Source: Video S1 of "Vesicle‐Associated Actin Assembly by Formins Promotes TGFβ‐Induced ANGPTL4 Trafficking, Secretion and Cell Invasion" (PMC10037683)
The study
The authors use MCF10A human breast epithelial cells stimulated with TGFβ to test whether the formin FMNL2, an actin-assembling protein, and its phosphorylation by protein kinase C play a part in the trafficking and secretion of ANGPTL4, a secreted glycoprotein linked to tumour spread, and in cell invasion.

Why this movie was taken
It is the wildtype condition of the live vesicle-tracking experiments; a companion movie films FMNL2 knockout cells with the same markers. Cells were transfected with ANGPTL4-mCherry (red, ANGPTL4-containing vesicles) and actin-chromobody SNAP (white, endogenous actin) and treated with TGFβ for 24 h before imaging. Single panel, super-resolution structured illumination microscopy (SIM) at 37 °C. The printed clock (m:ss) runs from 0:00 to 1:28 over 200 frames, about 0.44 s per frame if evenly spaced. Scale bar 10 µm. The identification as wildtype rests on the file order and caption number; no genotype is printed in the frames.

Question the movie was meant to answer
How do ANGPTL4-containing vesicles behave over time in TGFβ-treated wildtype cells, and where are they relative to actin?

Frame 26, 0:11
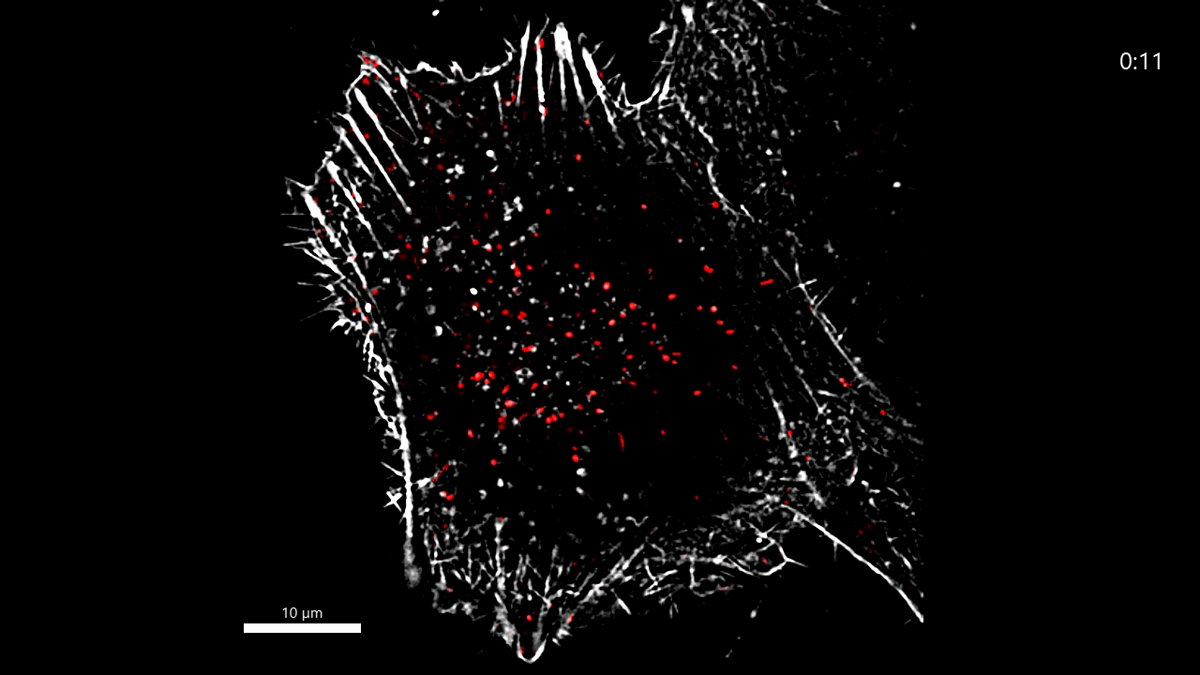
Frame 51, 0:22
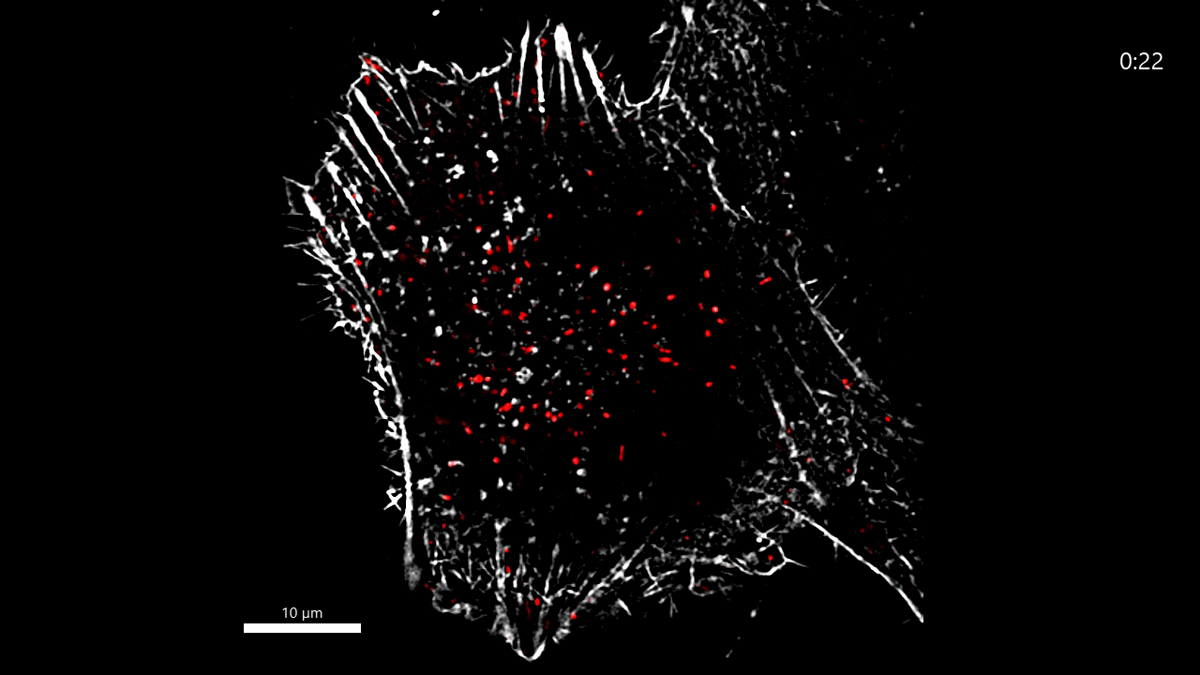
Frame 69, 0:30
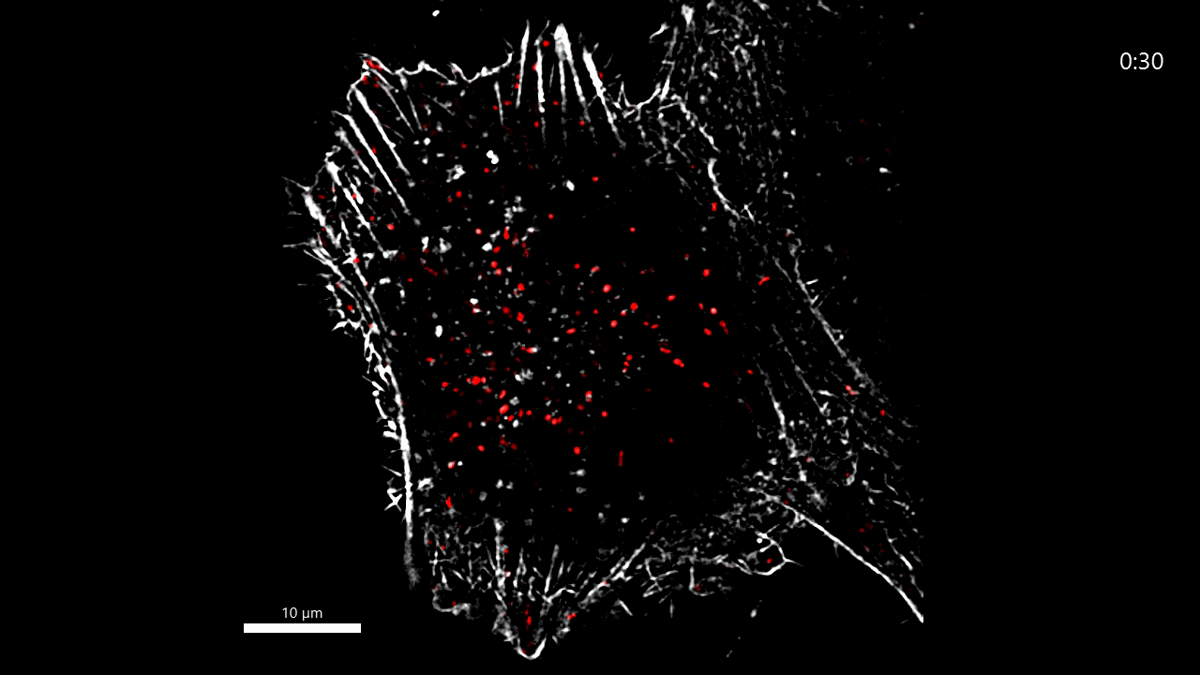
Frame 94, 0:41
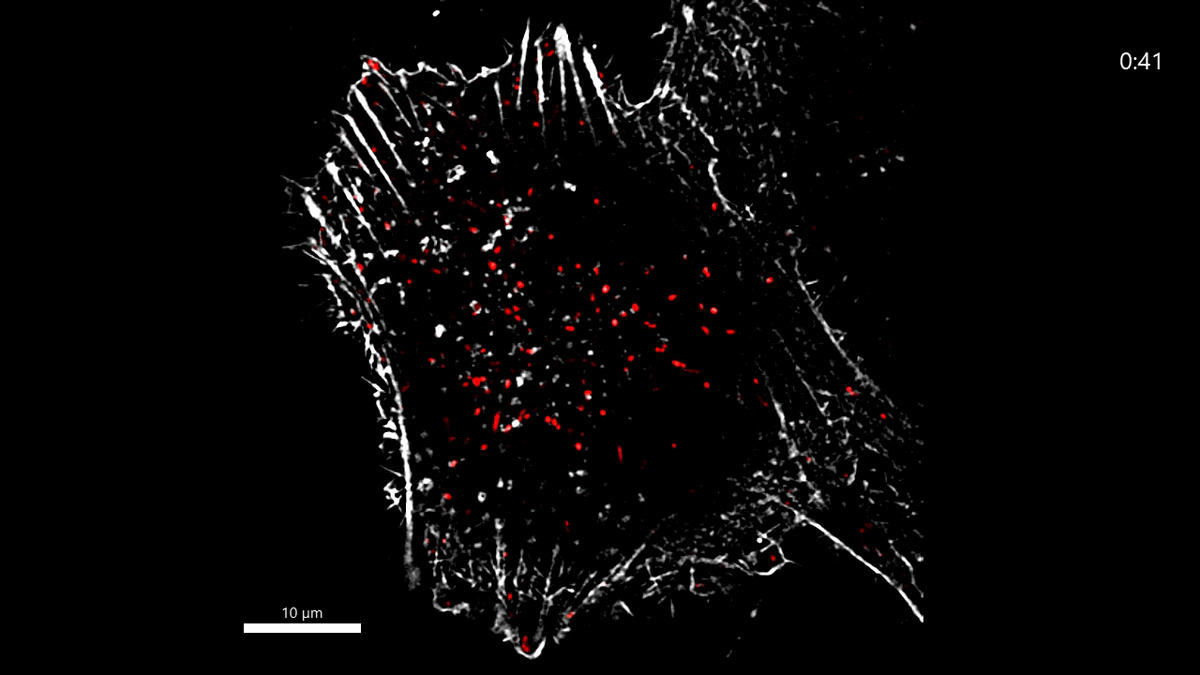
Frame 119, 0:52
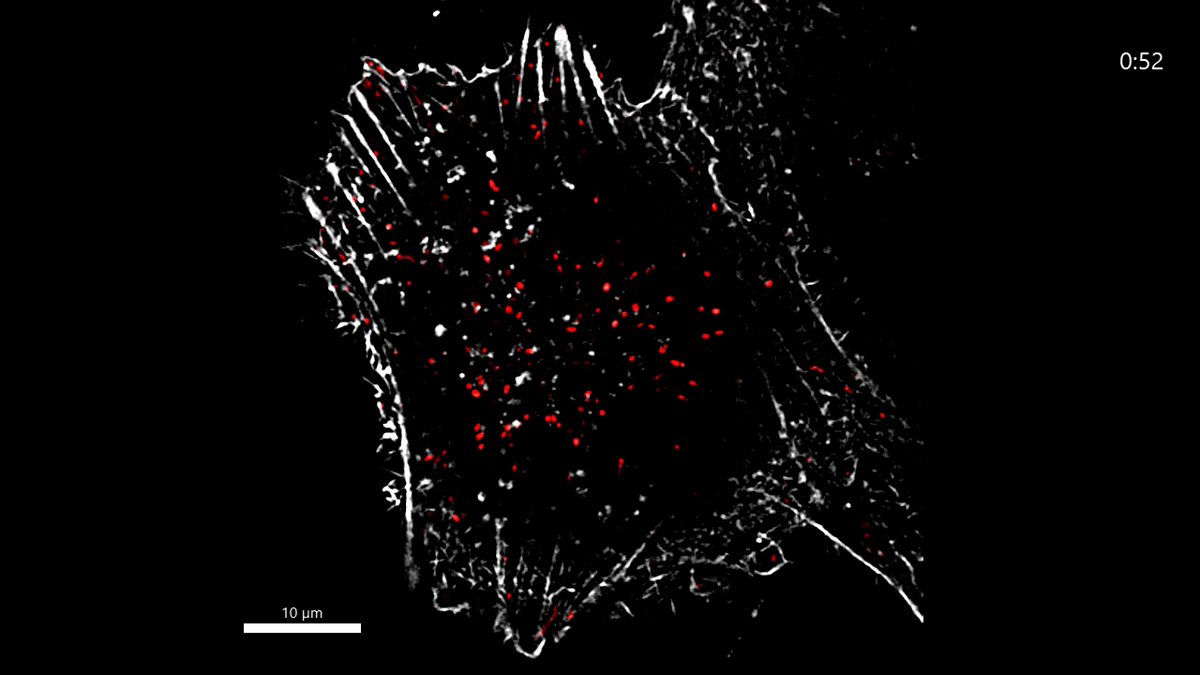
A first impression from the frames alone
An interior actin cluster opens into a ring, then closes into a compact patch that stays to the end. Seen: actin at this site begins as a cluster, opens from about 0:10 into a lobed ring about 1.5 µm wide that is clear until about 0:25, then loses its hole. A bright compact actin patch lies at nearly the same place from about 0:41 through 1:28. This revises the notes, which treated the ring as simply short-lived. Known: actin coats close around macropinosomes and compress large secretory granules after fusion in gland cells; podosome-like rosettes also form rings. Inference: this may be an actin coat that opens and constricts around an unlabelled compartment. ANGPTL4 does not fill the hole, which argues against a simple loaded granule but would suit an emptied one or an endocytic structure.

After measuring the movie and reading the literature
Actin cluster becomes a ring, then one spot
In one place in one TGFβ-treated breast epithelial cell, a stationary actin cluster opened into a small lobed ring for about 15 seconds; then one side faded while the other brightened into a patch that lasted to the end of the film, for reasons the film cannot show.

What cannot be tested comes first. This is a two-colour, single-view film of one wildtype cell, with no membrane label, no z-stack and no raw SIM data. Cause and mechanism are therefore open, and the full sequence was counted at one site only.

The event is visible, but not quite as described. In the lower half of the ANGPTL4 cloud a stationary actin cluster begins as an open C. For about 15 s (every frame from 28 to 61) it encloses at least one clear hole, often two, within an outline of about 1.6 by 1.2 µm. Its display actin rises to 1.37 times the first frame while the rest of the interior is at 1.05, a gain near the 91st percentile of interior sites, so not remarkable in itself. A stricter linked census credits the main hole for a shorter span, frames 43-61. Drift is under a pixel. Shuffled objects rarely enclose holes (0.025 against 0.275 per frame), but that null is lenient because it left out hollow objects and ignored clustering.

The late patch belongs to the same cluster: overlap tracking connects frame 200 to frame 1 at three thresholds, although at the lowest the tracker sits on the other lobe for part of the ring phase. The ring does not constrict concentrically. The upper-right arc falls from 158 to 37 grey levels while the lower-left lobe rises from 127 to 193, and the footprint only returns to its starting area.

ANGPTL4 is absent from the main hole. A vesicle skirts the cluster just before the ring completes, but equal red occurs in about a quarter of random discs and a later pass gives no ring.

Three other isolated hollow structures occur in this cell; none of the three ends as a brighter patch. In the knockout film 0 of 13 hole calls is an isolated ring, but one fibre-rich cell says nothing about FMNL2.

The paper shows this cell as the Figure 4 control and does not mark a ring; its actin result concerns brief assembly beside ANGPTL4 vesicles. The nearest known result is the hollow, immobile actin shell of MCF-10A endosomal compartments, followed by HeLa cortical vortices. What remains new is a faster, one-sided version at one site under TGFβ. I put a remodelling cortical or endosome-associated actin assembly at about 75%, and cannot choose between the two. It is a small, probably ordinary case.

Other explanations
1. Actin coat constricting an emptied secretory granule (a leading idea of the first reader): about 5%. For: empty hole, vesicle nearby just before. Against: starts as a C, often two holes, no concentric shrinkage, vesicle pass within chance.
2. Podosome-like or ARF6/Rac1 ventral rosette: about 8%. For: breast cells, EGF in culture medium. Against: those expand outward and last minutes (PMC4370635); outer size here stays 1.6-1.7 µm across the measured ring frames.
3. Chance enclosure by neighbouring puncta: about 6%. For: natural clustering is not in the null; the start is a cluster of lobes. Against: null test, and rising rim actin.
4. SIM reconstruction or defocus: about 6%. For: holes are small, display is saturated, sliding processing, no raw data or z. Against: neighbouring bright puncta keep solid centres in the same frames, by eye.

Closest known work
Nearest, PMC5483015 (opened): MCF-10A; hollow, nearly immobile actin shells about 1.2 µm across around basal endosomal compartments, with actin bursts. Left as different here: TGFβ alone, seconds not minutes, one side lost and the other kept; no IQGAP1 or membrane marker, so identity is unknown.
PMC5316839 (opened): HeLa cortical actin vortices, 500±50 nm, turning into stars and asters. Differs: cell type, early adhesion, smaller, no compact end patch described in the passages read.
PMC8590015 (opened): actin coats with gaps on new macropinosomes, which uncoat or collapse. Differs: labelled macropinosomes.
PMC4370635 (opened): ventral F-actin rosettes in breast cancer cells. Differs: expand outward, minutes.
PMC4359923, PMC6700138 (abstracts only): actin coats contract on fused lamellar bodies.
PMC5708734 (abstract only): submicron cortical actin clusters.

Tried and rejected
First crop in the wrong place, corrected at a check. Two script failures rerun. Whole-frame hole census picks up clock digits, scale bar and fibre gaps, so only isolated interior sites were used. (513,209) is a changing cluster without a stable ring. ANGPTL4 arrival as trigger: not supported. Concentric closing: not supported. Genotype comparison: untestable with one cell each.

